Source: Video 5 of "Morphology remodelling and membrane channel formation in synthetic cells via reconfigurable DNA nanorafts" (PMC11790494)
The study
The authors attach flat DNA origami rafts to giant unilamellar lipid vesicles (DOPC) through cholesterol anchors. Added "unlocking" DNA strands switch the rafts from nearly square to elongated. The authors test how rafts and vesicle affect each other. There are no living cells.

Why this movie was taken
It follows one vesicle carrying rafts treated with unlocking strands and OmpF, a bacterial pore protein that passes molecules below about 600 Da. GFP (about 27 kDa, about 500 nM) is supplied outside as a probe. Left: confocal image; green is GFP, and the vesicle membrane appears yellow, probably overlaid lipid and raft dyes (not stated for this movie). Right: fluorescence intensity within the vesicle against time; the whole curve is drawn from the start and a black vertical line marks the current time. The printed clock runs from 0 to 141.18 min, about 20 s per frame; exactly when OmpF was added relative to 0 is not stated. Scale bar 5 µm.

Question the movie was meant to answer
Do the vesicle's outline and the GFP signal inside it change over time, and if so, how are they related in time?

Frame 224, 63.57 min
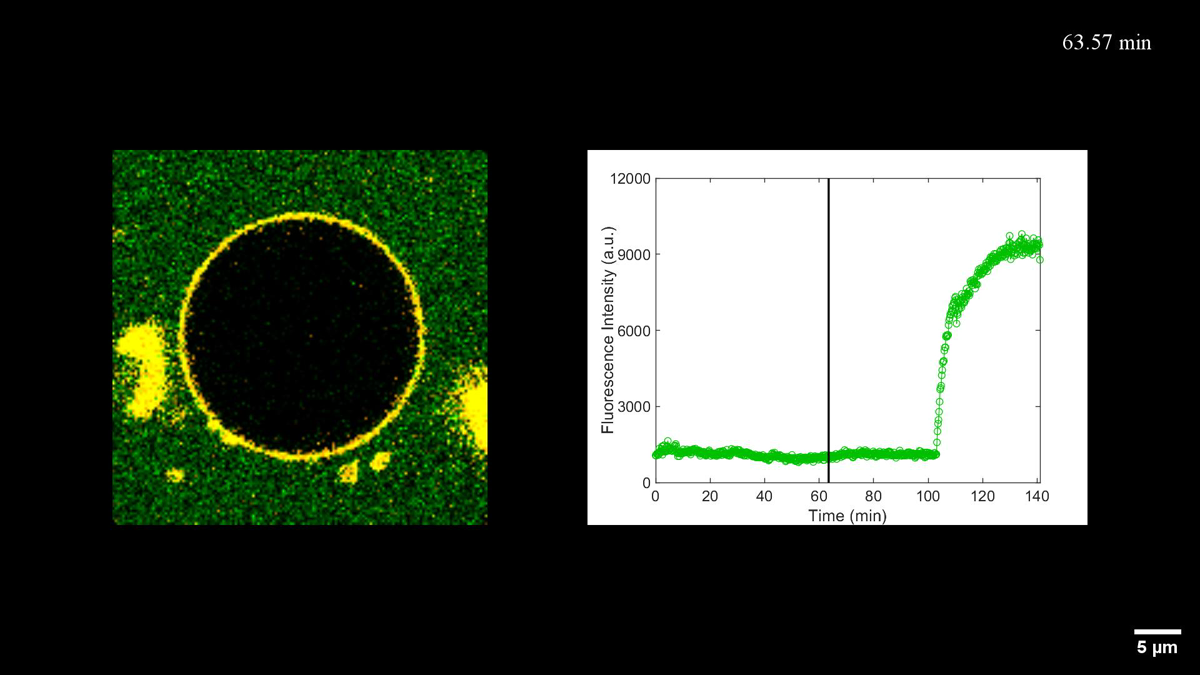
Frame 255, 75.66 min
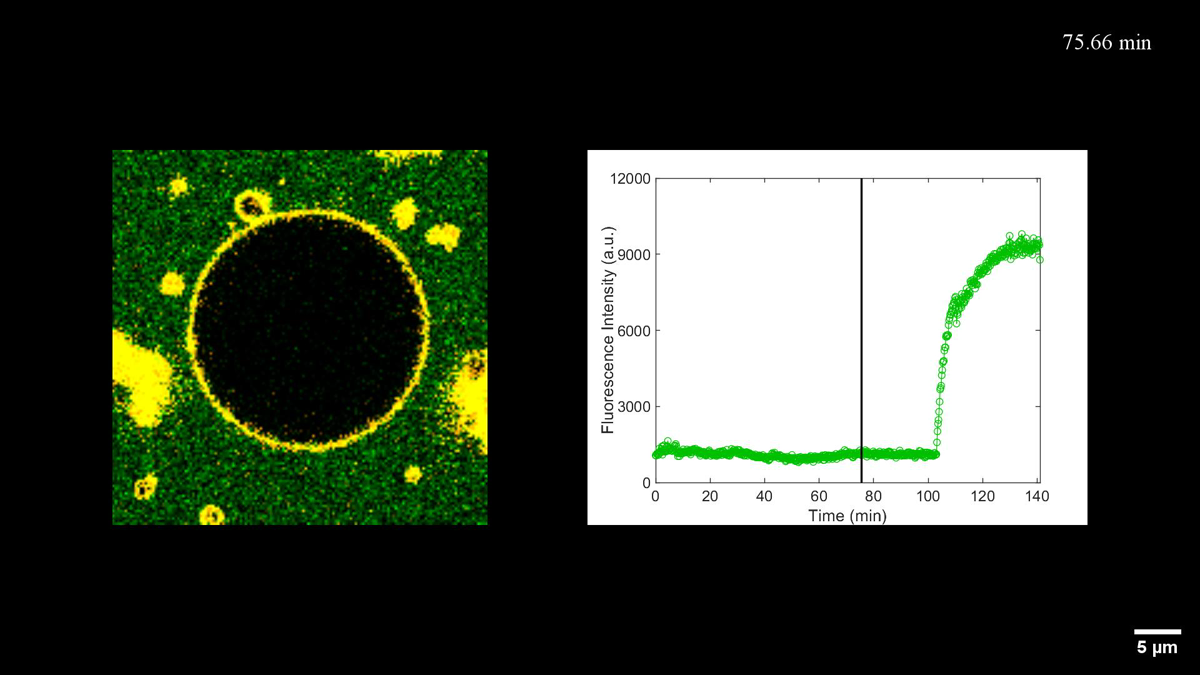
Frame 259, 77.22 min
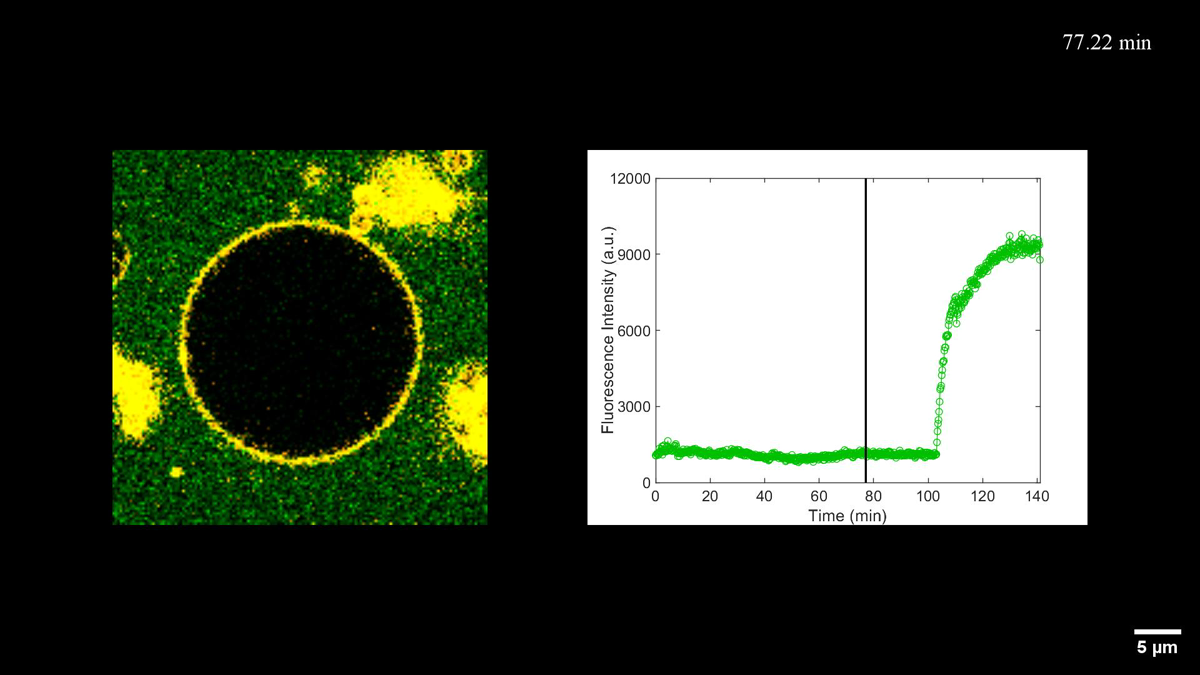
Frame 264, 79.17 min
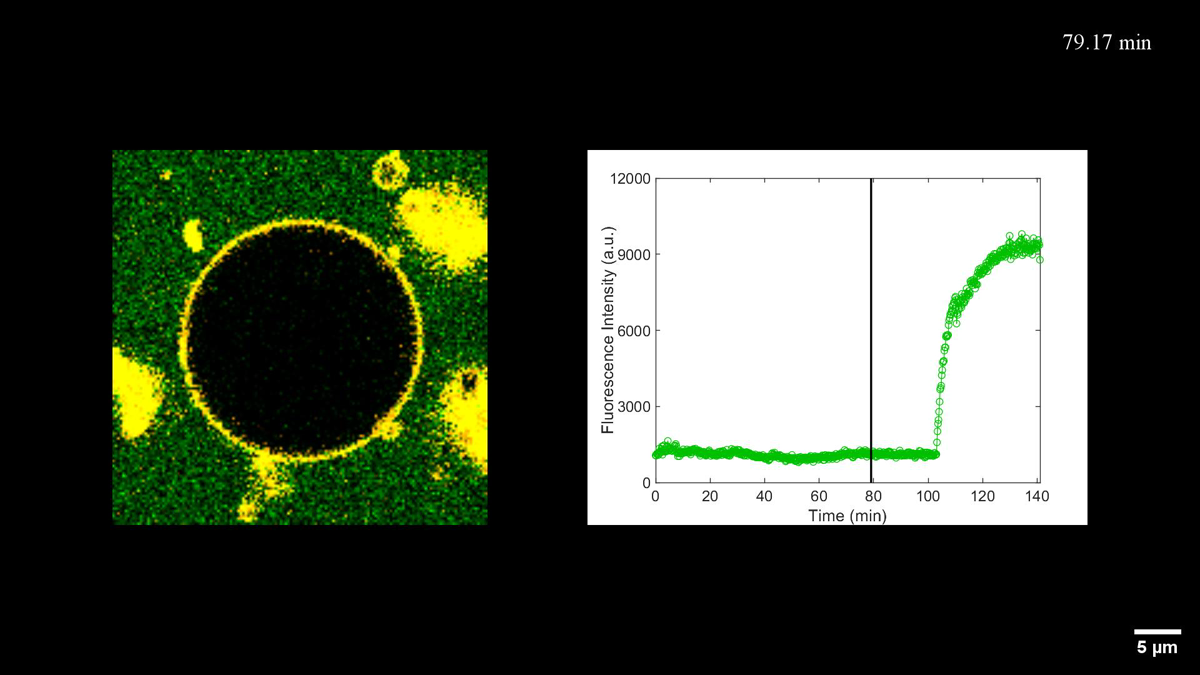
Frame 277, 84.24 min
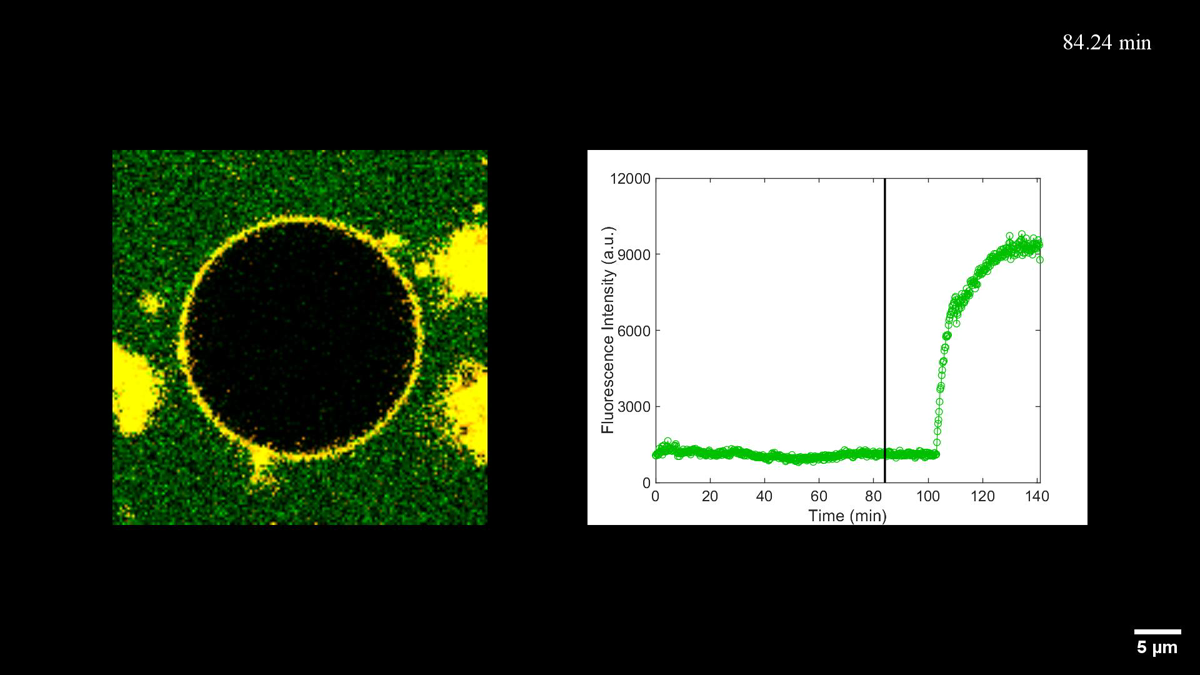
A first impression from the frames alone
Switch-like opening after some 50 min as a sealed sphere. Seen: the outline is round by about 55 min, yet the lumen stays dark until 102.96 min. It then brightens within one or two steps of about 23 s, with no slow foot on the trace. Inference: this looks like a threshold or rare nucleation event followed by rapid opening of many pores, not gradual accumulation of independent pores. Slow tension build-up, cooperative raft assembly or a chance defect could each set the delay.

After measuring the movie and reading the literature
Sealed vesicle opens suddenly, with a simultaneous jolt
In the one vesicle filmed, about 40 minutes after it had become round, a large protein began to enter within one 23-second frame at close to full rate, and in that same frame the visible outline jumped inward and sideways; the cause is untested.

This is one vesicle and one opening. Tension, raft positions and true 3D size were not measured, no other movie shows an opening, and a test for real shrinkage came out negative. What follows is what the pixels do show.

A vesicle coated with elongated DNA rafts, also given a small bacterial pore, rounds up and much later admits GFP, a protein too big for that pore. Outline roughness settles by 54-61 min. The lumen then stays flat and dark until 102.97 min. The next frame is 8 SD above baseline. A model in which entry starts at full rate at about 103.0 min fits far better than one in which the rate grows as channels accumulate. The best fit lets entry slow early, so opening was immediate, but a constant permeability afterwards is not shown.

In the frame of first entry the visible cross-section also shrinks by 1.8% in radius and shifts left; the right side ends about 0.6 µm inward. Outside GFP and neighbouring blobs do not step. Corrected for focus, this is a 7-SD step, exceeded among 286 only by a refocus. The outline slowly roughens afterwards.

I read this as one abrupt membrane event tied to a sudden movement or shape change. A tension-releasing rupture, with rafts then holding the hole open, is possible but untested. Against it, the equator is no smaller later and the ring thickens, so the vesicle may simply have moved vertically. A small neighbour touches the vesicle in that frame, but contacts in 88 of the 109 earlier frames brought no entry. Cause and consequence cannot be ordered within 23 seconds.

'Many pores' is not demanded: the flux fits about 20 channels of 15 nm or one hole of about 100 nm radius, though the published size cutoff favours small channels. One vesicle cannot separate random nucleation from a threshold. The paper's interventions at 30-120 min hint at a maturation delay with vesicle-to-vesicle spread.

Figure 3b already plots the delay and sharp rise, and the text says entry follows full recovery. The jump, the quiet wait and the kinetic test are not in the text, figures or supplement pages read. Sudden, random opening of tense vesicles is well known; lasting opening with a simultaneous jolt in this system would be a new case. Many vesicles filmed in 3D at sub-second speed, with outside osmolarity varied, would decide it.

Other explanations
1. Gradual accumulation of independent channels: about 5%. A growing rate fits far worse.
2. Memoryless nucleation versus slow threshold (tension, solute exchange, raft ordering): undecidable from 1 vesicle. Fig. 4d shows little influx when locking is added at 30 or 60 min, a broad spread at 80 and full filling at 120 min, leaning towards a maturation delay with spread; but these end points mix onset, filling and closure.
3. Collision, hemifusion or tug by a neighbour: about 15%. Small vesicles touch in frames 326 and 327. But contacts outside the attached-blob sector occur in 88 of the 109 preceding frames (217-325), and the bottom blob is attached in 62 of 62 frames from 264, all without entry. Contact is not sufficient; a special contact is not excluded.
4. Detachment or vertical movement merely coincident with opening: about 5% (only unexplained step above 4 SD among 286, in the onset frame). Movement as cause or result stays open.
5. Focus or stage artefact: about 3% (outside GFP and neighbours steady).
6. Chamber-wide disturbance: about 5%. Dark, intermediate and filled vesicles coexist at 80 min in S44, and a darker one among filled ones in S36c; these are other experiments, and this chamber was not tested.

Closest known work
Nearest: PMC11790494 (source; opened). Same vesicle, delay and sharp onset plotted. Left as new: the one-frame jump at onset, the kinetic test against gradual accumulation, and the quiet interval.
PMC13322974 (selected passages opened): later related raft system with light-opened small pores, shape recovery, then large long-lived pores; formation called 'not random but tightly regulated'. Passages read give no single-vesicle onset timing or jump.
PMC4197780 (selected passages opened): osmotic swell-burst cycles; abrupt pore opening relaxes tension and changes size. Different: pores short-lived and repeating, no rafts.
PMC9040846 (selected passages opened): giant vesicles under constant tension rupture at random times through nucleated nanopores. Different: imposed tension, whole-vesicle rupture.
PMC3457932 (listing only): lag before Bax pores in mitochondrial membranes.

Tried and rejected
True loss of area or volume at onset: unsupported (equatorial radius and ring width).
Pre-onset swelling as a tension sign: section radius rises 113.8 to 115.5 px between 69-76 and 90-103 min, but ring width falls 7.85 to 7.54 px, so vertical drift explains it.
Strictly constant rate after opening: my earlier reading, weakened because a free end point fits better.
Partial resealing near 109-111 min: close to the refocus and the two intensity estimates disagree; not claimed.
Contact as a sufficient trigger: rejected, 88 of 109 earlier frames had contact without entry.
Slow leak before onset: none.
Video 6b as a second opening: it is FRAP on an already open vesicle.
Literature: eight searches found no report of raft-pore opening with an outline jump; open-access titles and abstracts only.

